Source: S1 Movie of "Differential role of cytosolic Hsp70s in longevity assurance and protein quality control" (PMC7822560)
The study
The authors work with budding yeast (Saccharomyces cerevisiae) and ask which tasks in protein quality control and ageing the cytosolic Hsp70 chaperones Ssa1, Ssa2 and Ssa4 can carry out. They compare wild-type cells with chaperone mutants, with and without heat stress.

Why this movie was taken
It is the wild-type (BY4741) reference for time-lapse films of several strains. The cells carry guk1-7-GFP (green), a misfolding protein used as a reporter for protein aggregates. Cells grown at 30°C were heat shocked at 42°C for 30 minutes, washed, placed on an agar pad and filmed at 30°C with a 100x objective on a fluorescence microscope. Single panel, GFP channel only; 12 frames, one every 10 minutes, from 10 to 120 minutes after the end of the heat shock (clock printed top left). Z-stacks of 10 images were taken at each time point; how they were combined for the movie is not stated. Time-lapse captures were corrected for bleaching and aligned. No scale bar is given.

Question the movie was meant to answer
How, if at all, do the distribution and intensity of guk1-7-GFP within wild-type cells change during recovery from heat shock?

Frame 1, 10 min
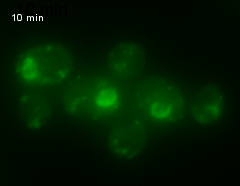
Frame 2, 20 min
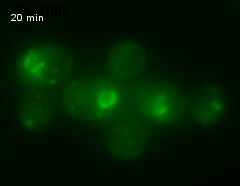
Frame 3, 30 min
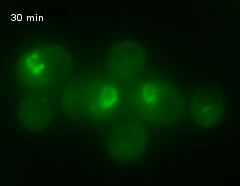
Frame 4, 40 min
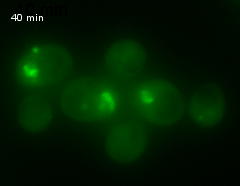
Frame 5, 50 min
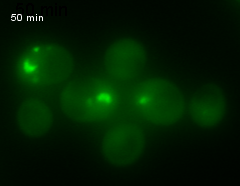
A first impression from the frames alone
Three large deposits pass from hollow or cup-like shells to compact masses in a similar window, before most of their signal is lost. Seen: the left-centre deposit is a ring with a paler middle until 30 min, opens to a crescent at 40 min and is a bright bean at 50 min. The third cell's goes from cup to filled mass to cup, then compact by 40 min. The upper-left deposit becomes a cup at 30 min, then a wedge and crescent. Substantial loss mostly follows. Inference: reporter may coat or fill the edge of a shared structure, and release or remodelling of that structure may come before extraction. Nucleolar recovery after heat is one candidate. The notes treat collapse and dissolution separately; the untested point is whether collapse is a required step. Rotation could mimic ring-to-crescent changes in any single cell, but is less likely to explain a similar order in three.

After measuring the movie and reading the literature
Protein rings shrink into lumps before they fade
After heat stress, three of the four large clumps of a misfolded protein in one field of yeast drew together from open, ring- or cup-like shapes into small lumps, with most of the glow lost during or after that step; the source paper already says that such rings turn into the last spots to be cleared.

First, what cannot be shown here. The movie has no nucleolar marker, the way its z-stacks were combined is not stated, and frames were bleach-corrected. Whether nucleolar recovery drives the change, or clearance requires it, is untested.

The first reader saw three large deposits of misfolded guk1-7-GFP go from hollow or cup-like to compact before most signal was lost. The shape change holds in 3 of 3. From 10 to 50 min half-maximum area fell from 245 to 92 px (upper-left), 273 to 117 (left-centre) and 227 to 62 (right-centre), while peaks brightened. The hollows are shallow and open, 4-22% of peak, so "shell" is too strong.

The order holds clearly in 2 of 3. After taking off the floor that remains once a deposit is gone, upper-left kept 1.00 and left-centre 0.85 of early signal at 50 min, then lost most by 80 and 70 min. Right-centre kept 1.01 at 40 min but only 0.49 at 50 min, so loss and contraction overlap. Against a clean order, left-centre lost about a fifth before it contracted, and upper-left about a fifth of its maximum as it shrank. A fourth deposit, in the far-right cell, faded without brightening.

Rotation is unlikely but not excluded by size alone: a simulated full ring or cup stays above 0.65 of its extent, a half-ring does not always, and the real ones fall to 0.57-0.68. That no ring-sized body returns, and that peaks rise, favours remodelling. Uneven extraction probably contributes.

In hsp104Δ 0 of 3 deposits compacts in a sustained way. But those cells are static overall, with consecutive-frame correlation 0.77-0.91 against 0.13-0.69 in wild type, so a specific role for Hsp104 in contraction does not follow. The other two mutants show compact foci without recognisable rings.

The source paper already has the main point. It places rings around Sik1, says they reform into foci that are resolved last, citing this movie, and says loss of Hsp104 stabilises them. It plots falling foci number (Fig 1F) and an averaged linear loss of focus brightness (Fig 3E); its model draws no collapse step (Fig 6B). Two other yeast papers describe nucleolar rings without this step in the passages I read.

Conclusion: real and already reported. What is added is only the order of contraction and loss, clear in two deposits, blurred in one and absent in a fourth. Summed z-stacks with a nucleolar marker every 1-2 min in many cells would settle it.

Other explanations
1. Rotation of an unchanged body (about 5-10%). A simulated rigid full ring or hemispherical shell never fell below 0.65 of its largest extent; a half-ring did in 16% of views. At the same 30% threshold the real extents at 50 min are 0.57-0.68 of their 10-30 min maxima, so the size test alone is not decisive. No ring-sized body returns later, and peaks rise in all three.

2. Uneven extraction, with part of the ring dissolving (about 35% as a contributor, compatible with the main reading). For: RC loses half its corrected signal by 50 min as it shrinks; UL and LC show partial early loss; hsp104Δ blocks both steps. Against as sole cause: UL and LC keep 1.00 and 0.85 at 50 min.

3. Arriving puncta hide early loss (about 25% as a contributor). For: UL excess rises from 25,030 to 34,488 by 30 min. Size check: signal outside the main body falls only by about 1,230, so visible puncta beyond 15 px do not account for the rise.

4. Focus, projection or normalisation (about 10%). Edges are steady, but frames were bleach-corrected by simple ratio and the projection is unknown.

5. The nucleolus itself shrinks and carries its coat inwards: not testable without a marker.

6. For the hsp104Δ control: those cells are generally static. High-pass correlation of consecutive frames is 0.77-0.91 against 0.13-0.69 in wild type, so lack of compaction may reflect poor general recovery.

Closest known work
Nearest: PMC7822560 (source, opened). Same ring-to-foci change, same movie, same hsp104Δ stabilisation. What is left as new is only the order and size of contraction against signal loss, in 3 cells.

PMC10342647 (opened, passages): nucleolar rings holding misfolding reporters at 42°C in fission and budding yeast; cites reversal of ring contents on recovery; aggregate centres need Hsp104 to disassemble. No ring-to-lump step in the passages read.

PMC9636550 (opened, passages): guk1-7 and pro3-1 nucleolar ring-shaped assemblies at 42°C; hsp104Δ impairs inclusion formation and clearance. No ring collapse in the passages read.

PMC11791210 (opened, passages): human nucleolus-related inclusions eliminated in recovery by nuclear proteasomes and HSP70. Different organism and inclusion.

PMC6570483 (not opened, abstract only): reversible nucleolar accumulation of chromatin regulators after heat shock.

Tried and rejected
Hole filling found no enclosed dip over 6 grey levels even where the eye sees a ring, because the rings are open; replaced by opposed-rim depth, which is shallow. Radius of gyration was contaminated by satellite spots. Uncorrected excess ratios overstated what was left, since the measure keeps a floor after a deposit is gone; for RC at 50 min 0.70 becomes about 0.49. The first rotation simulation showed half-maximum size can mislead for an edge-on flat ring, so 30% was used: extents fall from 10 to 50 min, UL 26.6 to 16.6 px, LC 25.6 to 19.3, RC 24.4 to 16.6. At 25%, LC is unchanged (26.9 at both 10 and 50 min). Neighbour cytosol is not a stable intensity reference: it rises from 45 to 55 in the top cell by 50 min. Areas after 70 min in LC and RC run into the cytosol and were dropped.

